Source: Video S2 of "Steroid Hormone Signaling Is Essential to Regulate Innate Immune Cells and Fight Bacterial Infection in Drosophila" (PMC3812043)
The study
The authors study hemocytes, the macrophage-like immune cells of Drosophila, at the start of metamorphosis, and test what the steroid hormone ecdysone does in them. They use the HmlΔ-Gal4 driver to express transgenes in hemocytes and film the cells live through the cuticle of the animal.

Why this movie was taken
It is the ecdysone-receptor-blocked condition, to be compared with a control movie (HmlΔ>GFP) over the same period. The prepupa is HmlΔ>GFP, EcRB1DN: its hemocytes express GFP together with a dominant-negative form of the ecdysone receptor isoform EcRB1, meant to block their response to the hormone. Single panel, shown in greyscale; the bright signal is GFP in hemocytes lying under the dorsal epithelium. Laser-scanning confocal time-lapse, one frame per minute for 3 h, played at 7 frames per second. The printed clock gives minutes after puparium formation (APF), from 60 to 240 min. Scale bar 20 µm.

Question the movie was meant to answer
How do hemocytes with a blocked ecdysone receptor behave, in position and in shape, during these hours of early metamorphosis?

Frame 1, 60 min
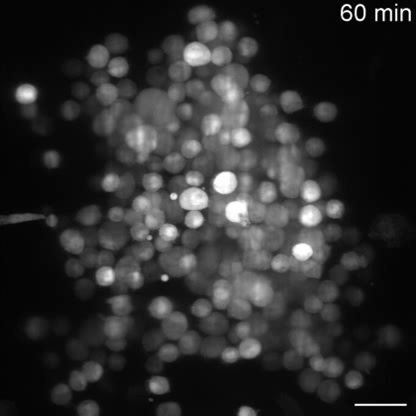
These are hemocytes, mostly plasmatocytes, the macrophages of the fly. In larvae many of them sit as sessile clusters against the body wall while others circulate in the hemolymph. The ecdysone pulse that triggers puparium formation normally acts through EcR and its partner Ultraspiracle to switch on target genes. Around this time, in normal animals, hemocytes leave their clusters, spread, become migratory and take up debris from dying larval tissues. Here the dominant-negative EcRB1 should occupy receptor partners and target sites without activating transcription, so the animal enters metamorphosis while its hemocytes should be largely deaf to the signal. The movie asks whether they still disperse and change shape.

At 60 min APF the hemocytes are still massed in one dense cluster under the dorsal epithelium, several layers deep judging by the blurred cells behind the sharp ones, with only a few outliers. Most are smooth spheres about 8 µm across, without visible lamellipodia or long protrusions, suggesting little adhesion-driven spreading. One elongated, spindle-like cell at the flank is an exception. Some cells are larger, and GFP brightness varies, probably through differing driver strength or depth. Small bright bodies may be cell fragments. One frame cannot show motility, or whether controls look different this early.

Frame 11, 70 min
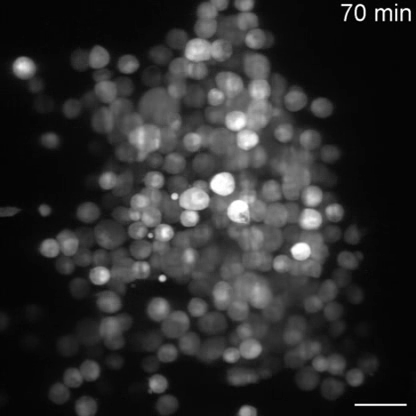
The hemocytes stay clustered and rounded, which fits a blocked ecdysone response: in the control film over these same minutes, cells already carry fine protrusions and trade places, and other work sees normal hemocytes starting to leave the dorsal patches at 1 h APF (PMC3863427). Cells in the middle of the mass barely move over 10 min. A bright outlier makes most of its shift in short steps, and in one arm of the cluster a rounded cell slips about 9 µm past its neighbours, mostly in the later minutes, without visibly extending lamellipodia.

The cluster also gains a cell. A very bright round hemocyte, absent at 64 min, is lodged on the flank at 65 min, then rolls about 10 µm around its new neighbour and settles against it by 70 min, probably captured from the hemolymph. Such arrival and stepwise sliding of spheres is more likely passive, driven by flow or body-wall movement in loosely attached cells, although thin protrusions could be missed.

The spindle-shaped cell withdraws its tip from the small round cell beside it, by retraction or by being pulled away. One very bright cell keeps dark inclusions at a ragged margin, possibly vacuoles; no uptake of the nearby small bodies is visible.

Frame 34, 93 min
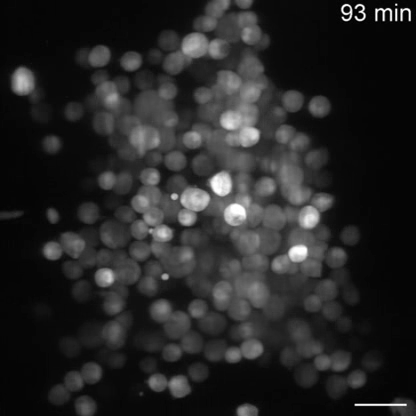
The hemocytes still neither disperse nor spread at 93 min: the dense mass persists, most cells stay smooth and round, and those at its centre hardly change places. The sharpest displacement of settled cells comes between 92 and 93 min and involves several edge cells: the bright outlier jumps about 5 µm and the small round cell near the spindle-shaped one shifts about 3 µm toward the cluster. Over the whole interval, cells on the opposite flank also move inward by several micrometres. Abrupt displacement shared by edge cells favours the passive explanation, probably body-wall or hemolymph movement. The outlier's elongated shape may partly be motion during the scan.

Hemolymph transport is now visible. A string of blurred cells lies along one arm at 75 min and is gone a minute later, and two round cells arrive below the cluster by 76–77 min. The brighter newcomer bobs back and forth by several micrometres and comes to rest against a round neighbour at 91–93 min, its outline briefly knobbly with short points. Back-and-forth movement suits a loosely caught cell better than crawling.

Limited shape change persists. One very bright cell becomes angular with a short point, so cortical remodelling may not be abolished. Its ragged neighbour becomes rounder, with dark inclusions now inside a smoother outline; this fits vacuoles, though rotation could also explain it. The small free bodies remain outside cells.

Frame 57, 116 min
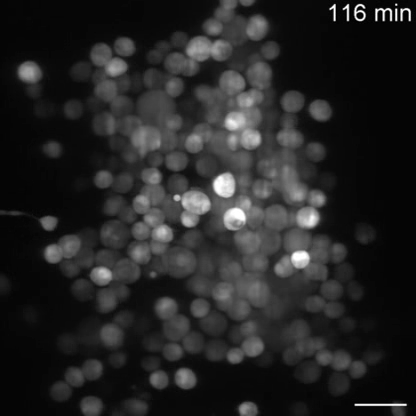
At 116 min the hemocyte cluster remains dense and mostly rounded, still without dispersal or visible lamellipodia, consistent with a blocked ecdysone response. The clearest exception is on the flank: by 97 min a thin process links the spindle-like body to the small neighbouring cell, whose body then becomes teardrop-shaped and keeps its roughly 15 µm tail through 116 min. The two parts are probably one tailed hemocyte, so the earlier "withdrawal" may instead have been a thin segment leaving focus; a process or membrane tether joining two cells also remains possible. This cell can clearly hold a long protrusion, perhaps through escape from the block or stretching of an attachment.

After about 104 min, two rounded cells near one corner of the mass shift together toward its edge, by about 5–10 µm, again suggesting passive displacement. The bright outlier repeatedly elongates and rounds, supporting motion during the scan. The angular cell loses its point, consistent with limited cortical remodelling or rotation. One free body dims and drifts, with no visible engulfment.

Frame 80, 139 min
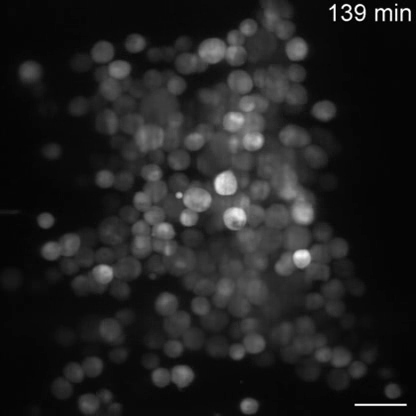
The hemocyte mass is deformed as a loosely coupled sheet rather than dispersing: within a single minute, 125 to 126 min, its outer arm shifts sideways and toward the middle of the mass. One large cell near the arm's base moves roughly 11 µm, then recoils by about half by 131 min, while a cell farther out is thrown more than 20 µm and ends about 17 µm from its 116-min position. Central cells do not move, or are almost back in place. This abrupt, graded, partly reversible displacement of cells that stay round strongly favours mechanical force, probably body-wall contraction or a hemolymph surge, over migration. The lasting offset suggests weak contacts that can slip.

The tailed hemocyte becomes round after 124 min. A short distal strand remains with a gap between, so the process may have broken or thinned, perhaps under the same strain, although part of it may simply be out of focus. Most cells still lack lamellipodia, and the small free body beside a large hemocyte remains outside it, consistent with a continued ecdysone block.

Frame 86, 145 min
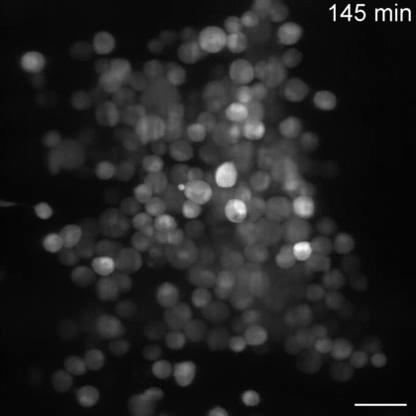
The hemocyte cluster is again displaced as loosely held cells: most shift together by about 3 µm, mainly after 141 min, which probably reflects body-wall or whole-animal movement. A sharper step between 141 and 142 min moves cells individually. A lone round cell that had been drifting toward the tip of a peripheral chain since 139 min jumps about 6 µm and attaches to its end, and one at the opposite edge leaves its place. In the same minute a blurred clump appears beside an isolated cell on the flank and stays, while other clumps come and go at the lower margin. Gain, loss and brief lodging together fit circulating or dislodged hemocytes carried by hemolymph, though depth changes could bring in some.

The flank hemocyte again has a tail joined to the distal strand, so the earlier gap was probably thinning or loss of focus rather than breakage. The free body remains uneaten, and nearly all cells remain rounded without visible lamellipodia, still consistent with a blocked ecdysone response.

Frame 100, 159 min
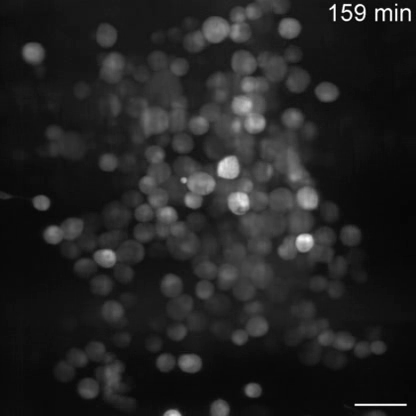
Hemocytes in the cluster keep their places relative to one another: most drift together by 2–3 µm, gradually through the interval. A shift shared even by isolated outliers is probably movement of the body wall or whole animal, not migration. The cells thus remain massed and mostly rounded, without visible lamellipodia, still consistent with blocked ecdysone reception.

Material at the lower margin turns over much faster. Blurred clumps come and go until about 152 min, then none lodges until an irregular group is suddenly beside the edge cells at 159 min, absent a minute earlier. These are probably hemocytes or fragments carried by hemolymph, and their brief stay suggests weak attachment. The clump on the flank, by contrast, holds.

Cell shape is not frozen. The very bright central hemocyte becomes blunter and more angular, and a cell near the lower edge goes from upright to briefly pointed, then to an oval lying sideways; limited cortical remodelling or rotation could explain both. The flank hemocyte keeps its tail and sits slightly nearer the distal strand. The small free body remains beside its large neighbour, uneaten.

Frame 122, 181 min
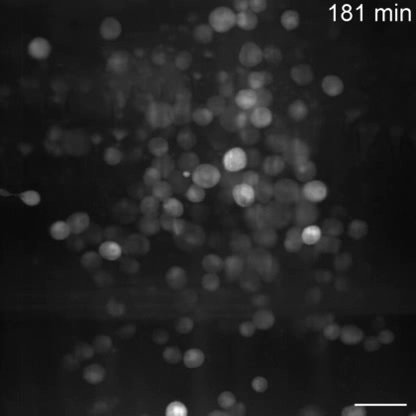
The one tailed hemocyte on the flank is now drawing in toward its distal strand, the clearest candidate so far for movement generated by a cell itself. From about 166 min its body moves against the small shared drift, roughly 6 µm relative to the cluster by 181 min, and the visible link shortens by about half while the body keeps a teardrop shape. Actomyosin contraction along an anchored process is a probable cause, although the strand also shifts outward, so an external pull remains possible. Around 173–175 and again near 179 min the body looks doubled or swollen, then recovers, probably because another round hemocyte briefly lies against it.

The rest of the hemocytes stay massed and rounded, without visible lamellipodia, still consistent with blocked ecdysone reception. The angular central hemocyte rounds up, so its corner was not the start of lasting spreading. The blurred group at the lower margin is gone by 160 min, supporting weak lodging, and the free body remains uneaten. Deeper hemocytes dim while a haze and faint rows of angular structures come up, probably body-wall or cuticle coming into a shallower focal plane; similar structures appear in the control, so the fading is not evidence of dispersal.

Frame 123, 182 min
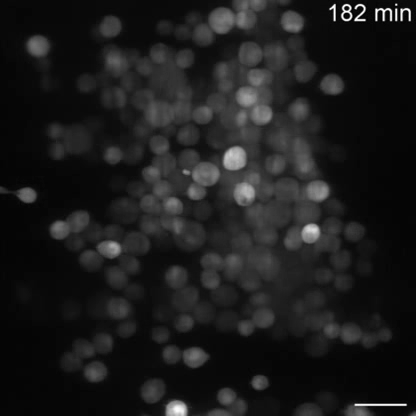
The hemocytes have not dispersed: the deeper cells that faded by 181 min are back within one minute, rounded and mostly where the cluster already lay, while the faint angular structures vanish. So many cells could not have migrated back that fast, so this is almost certainly a refocus to a deeper plane, which confirms that the fading was optical. The population is still massed, without visible lamellipodia, consistent with blocked ecdysone reception. Extra round cells at the lower margin probably came into view the same way, although arrival in the hemolymph cannot be excluded.

The tailed flank hemocyte sits about 1 µm farther toward its strand, continuing its earlier direction, but the focus change makes so small a step weak evidence of contraction. Two other hemocytes, one on the flank and one near the lower margin, now show short points. These could be small protrusions or attachments newly in focus; one frame cannot show whether they last. The free body looks more elongated but remains outside its large neighbour.

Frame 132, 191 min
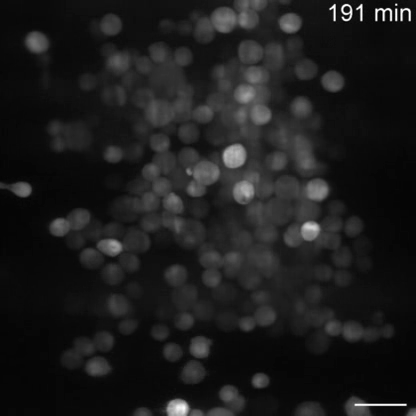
One isolated hemocyte beyond the cluster's lower margin now travels alone, the longest sustained movement of a single cell so far. It drifts up to the very bright edge cell by 185–187 min, with an irregular, elongated outline near 186 min, then leaves it and crosses to the pointed hemocyte, covering roughly 19 µm net by 191 min, nearly all after 185 min. Its progress over several minutes while nearby cells stay put could reflect crawling, but no lamellipodium is visible, and a weakly attached cell rolling from one contact to the next in hemolymph remains plausible.

The pointed hemocyte shifts about 3 µm away as the traveller nears, perhaps pushed. Its point changes direction and the body turns angular, so it is remodelling or rotating rather than spreading.

The tailed flank cell closes another 2 µm on its strand, supporting continued shortening of the link. The free body, now elongated and pivoting, stays at the edge of its large neighbour but is not engulfed. The rest stay massed and rounded, drifting together by about 1 µm, so the cluster as a whole still does not disperse.

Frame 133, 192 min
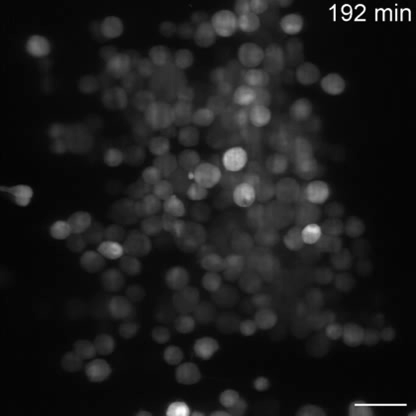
The hemocyte cluster still does not disperse. Almost all its cells, and the isolated outliers, shift together by about 1 µm, which again points to body-wall or whole-animal movement, and they stay rounded without visible lamellipodia.

The independent movement is beyond the lower margin. The cell that travelled there and its pointed neighbour move apart, each about 2 µm sideways in opposite directions after allowing for the shared shift, and the neighbour becomes broader and loses its earlier point. The traveller does not continue on its path, which weakens the case for directed crawling; two loosely held cells rolling or releasing from brief contact is more likely. A hemocyte to one side of them also rounds up, so these short points do not lead to spreading here.

The tailed flank cell stops approaching its strand, and a rounded lobe appears on one side of its body, as it did briefly around 173–179 min. Another hemocyte lying against it, a pivot on its attachment, or movement during the scan could each explain this; one frame cannot decide. The free body now touches its large neighbour, unengulfed.

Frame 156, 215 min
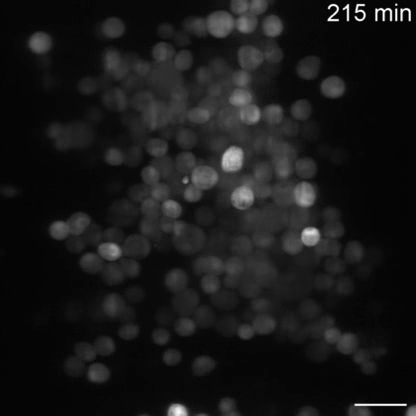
The hemocytes still do not disperse. One flank of the cluster instead slides inward: several deeper cells and one near its edge move about 4–7 µm toward the middle while superficial neighbours stay put, the fastest of them by 197 min. They remain rounded, without visible lamellipodia, so layers slipping under body-wall strain or hemolymph pressure is more likely than migration.

Flow is evident along the lower margin. A blurred, elongated group of cells sweeps in at 193 min, and the traveller's former neighbour is gone by 194 min, probably dislodged with it. From about 202 to 211 min a blurred string of cells hangs there and swings, then disappears. At 210–213 min the chain of cells at the outer corner bends away from the mass, its tip moving roughly 10 µm, as loosely adhering cells would in flow. The former traveller only wanders back and forth and holds a thin process about 5 µm long near 200 min, so its fine protrusion did not lead to directed crawling.

The tailed hemocyte moves another 5 µm outward while fading steadily, probably out of focus, though death is possible. The very bright central cell becomes angular again, showing limited cortical change. The free body stays close to its large neighbour without being engulfed and is slightly apart from it at 215 min.

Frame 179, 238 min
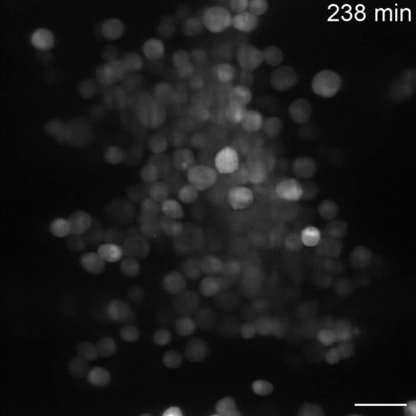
Near the end of the period, most hemocytes remain one rounded mass, consistent with a lasting ecdysone block, but two shapes break the pattern. At 225–231 min a spread hemocyte with fine finger-like processes passes outside the cluster; by 232 min it trails a long tail and it then leaves the field. It covers several micrometres per minute and about 20 µm in the 231–232 min step, too fast for the crawling seen in the control, so it was probably carried, and may have spread elsewhere or escaped the block.

The second is a tether. An angular hemocyte lies in the gap beside one arm at 229–231 min; a minute later it is gone, and a strand about 20 µm long spans from the arm to the main mass. It thins, releases at the arm by 235 min and shortens toward the mass, disappearing by about 237 min. This is probably that cell or its attachment, stretched as the contacts on this flank slip: a very bright edge cell moves about 6 µm inward and turns from upright to a sideways oval, and neighbours shift 7–10 µm, partly in the same 231–232 min step. The bent chain at the lower corner folds back toward the mass, again showing flexible, weak attachment.

The free body drifts onto a different, dim hemocyte and fades. Uptake is now possible, but overlap in depth explains it equally well. The tailed hemocyte is no longer visible, its fate unresolved.

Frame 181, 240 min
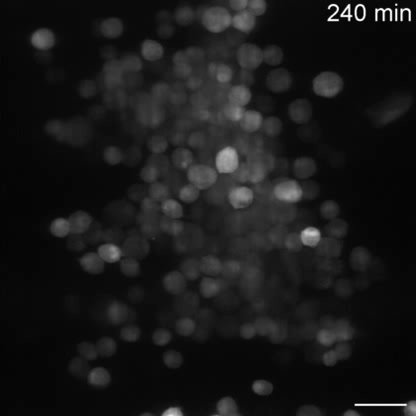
The hemocytes end the three hours as they began, massed and mostly smooth and round, without visible lamellipodia in the cluster, while in the control film at this time the cells are scattered and many bear fine protrusions. This fits a lasting block of the ecdysone response.

The hemocytes that still change place do so abruptly and singly. A dim round cell at the lower margin broadens sideways at 239 min and is gone by 240 min while its neighbour stays. This is probably detachment into the hemolymph, with the broadening partly motion during the scan, but loss from focus is possible.

Beyond the flank, a blurred, elongated body about 16 µm long moves inward by roughly 11 µm in two minutes, faster in the second. It lies where the spread hemocyte left the field a few minutes before and may be the same cell returning. Its speed suggests flow rather than crawling, so its shape is weak evidence for spreading after contact with this tissue. The bright speck over a dim hemocyte in the cluster stays with that cell, leaving uptake possible but unproven.

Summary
Ecdysone released around puparium formation acts through EcR and Ultraspiracle to change gene expression. In other work, hemocytes begin to leave the dorsal sessile patches at 1 h APF and polarise, and dominant-negative EcR stops ecdysone-induced motility ex vivo (PMC3863427). Here EcRB1DN should block that response within the hemocytes while the animal itself proceeds through metamorphosis.

From 60 to 240 min the hemocytes stay massed under the dorsal epithelium, mostly as smooth spheres without visible lamellipodia. Recognisable bright cells remain near their original neighbours for three hours. Most displacement looks passive: an outer arm jumps in one minute at 125–126 min and partly recoils, a flank slides inward after 192 min and again by 238 min, and a chain bends and folds back. Single cells and blurred clumps lodge, swing and leave, as if carried by hemolymph. Fading up to 181 min is optical, since the cells return at 182 min. Exceptions are few: a tailed hemocyte shortens its link from about 166 min, a spread cell with finger-like processes passes at 225–231 min, and a strand is drawn out at 232–236 min.

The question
Hemocytes expressing EcRB1DN remain clustered and mostly rounded; they neither disperse across the epithelium nor develop lasting spread shapes. After removing shared drift, tracked cells move a median of 1.3 µm net in 20 min, against at least 5.2 µm in the control film, where fast cells are lost from tracking. The 60- and 240-min images still match here (correlation about 0.6) but not in the control (about 0), where the patch thins into scattered cells. A few cells here shift by 10–20 µm, but mostly abruptly, jointly or reversibly.

The shape difference is real but finer than "round versus spread": control bodies are also fairly compact, and coarse elongation does not separate the films. What distinguishes them is the fine protrusions many control cells bear, rarely seen here. The control cells look brighter, which may help reveal them. The control patch is already looser at 60 min, so some difference predates the film.

The movie with its control supports the view that blocked ecdysone reception prevents dispersal. A second EcRB1DN animal, in the wound film, also keeps its main mass from 90 to 230 min, but this is still one or two animals. Loss of some cells cannot be excluded, because focus changes and GFP dims.

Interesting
1. A few cells hold long or finger-like processes: the tailed hemocyte, which draws toward its strand from 166 to 191 min, and the spread cell passing at 225–231 min. They may have escaped the block, or protrusion and contraction may not need EcR; external pulling and carriage by flow are also possible. Confidence is low. Actin and myosin reporters, an EcR-response reporter and laser cutting of the process would test this.

2. The cluster deforms like a loosely coupled sheet, with partial recoil by 131 min, lasting slip, and a tether about 20 µm long that stretches and releases at 232–236 min. Hemocytes may be held by weak contacts that resist dispersal but yield to strain. Larval sessile attachment needs the receptor Eater (PMC4359741), so retained larval adhesion is one candidate. Confidence is moderate that the movement is passive, low on its molecular basis. Tracking an epithelial marker alongside the hemocytes, and depleting Eater in EcRB1DN hemocytes, would test it.

3. A small GFP-positive body lies at the edge of a large hemocyte for much of the film, touching it clearly at 192 min, without uptake, then moves onto a dimmer hemocyte by about 229–233 min and fades. Engulfment may be impaired, or the body may lack "eat-me" signals. Confidence is low: this is one body, and its final overlap could be slow uptake. Injecting pH-sensitive bacteria or apoptotic particles into control and EcRB1DN prepupae would test it.

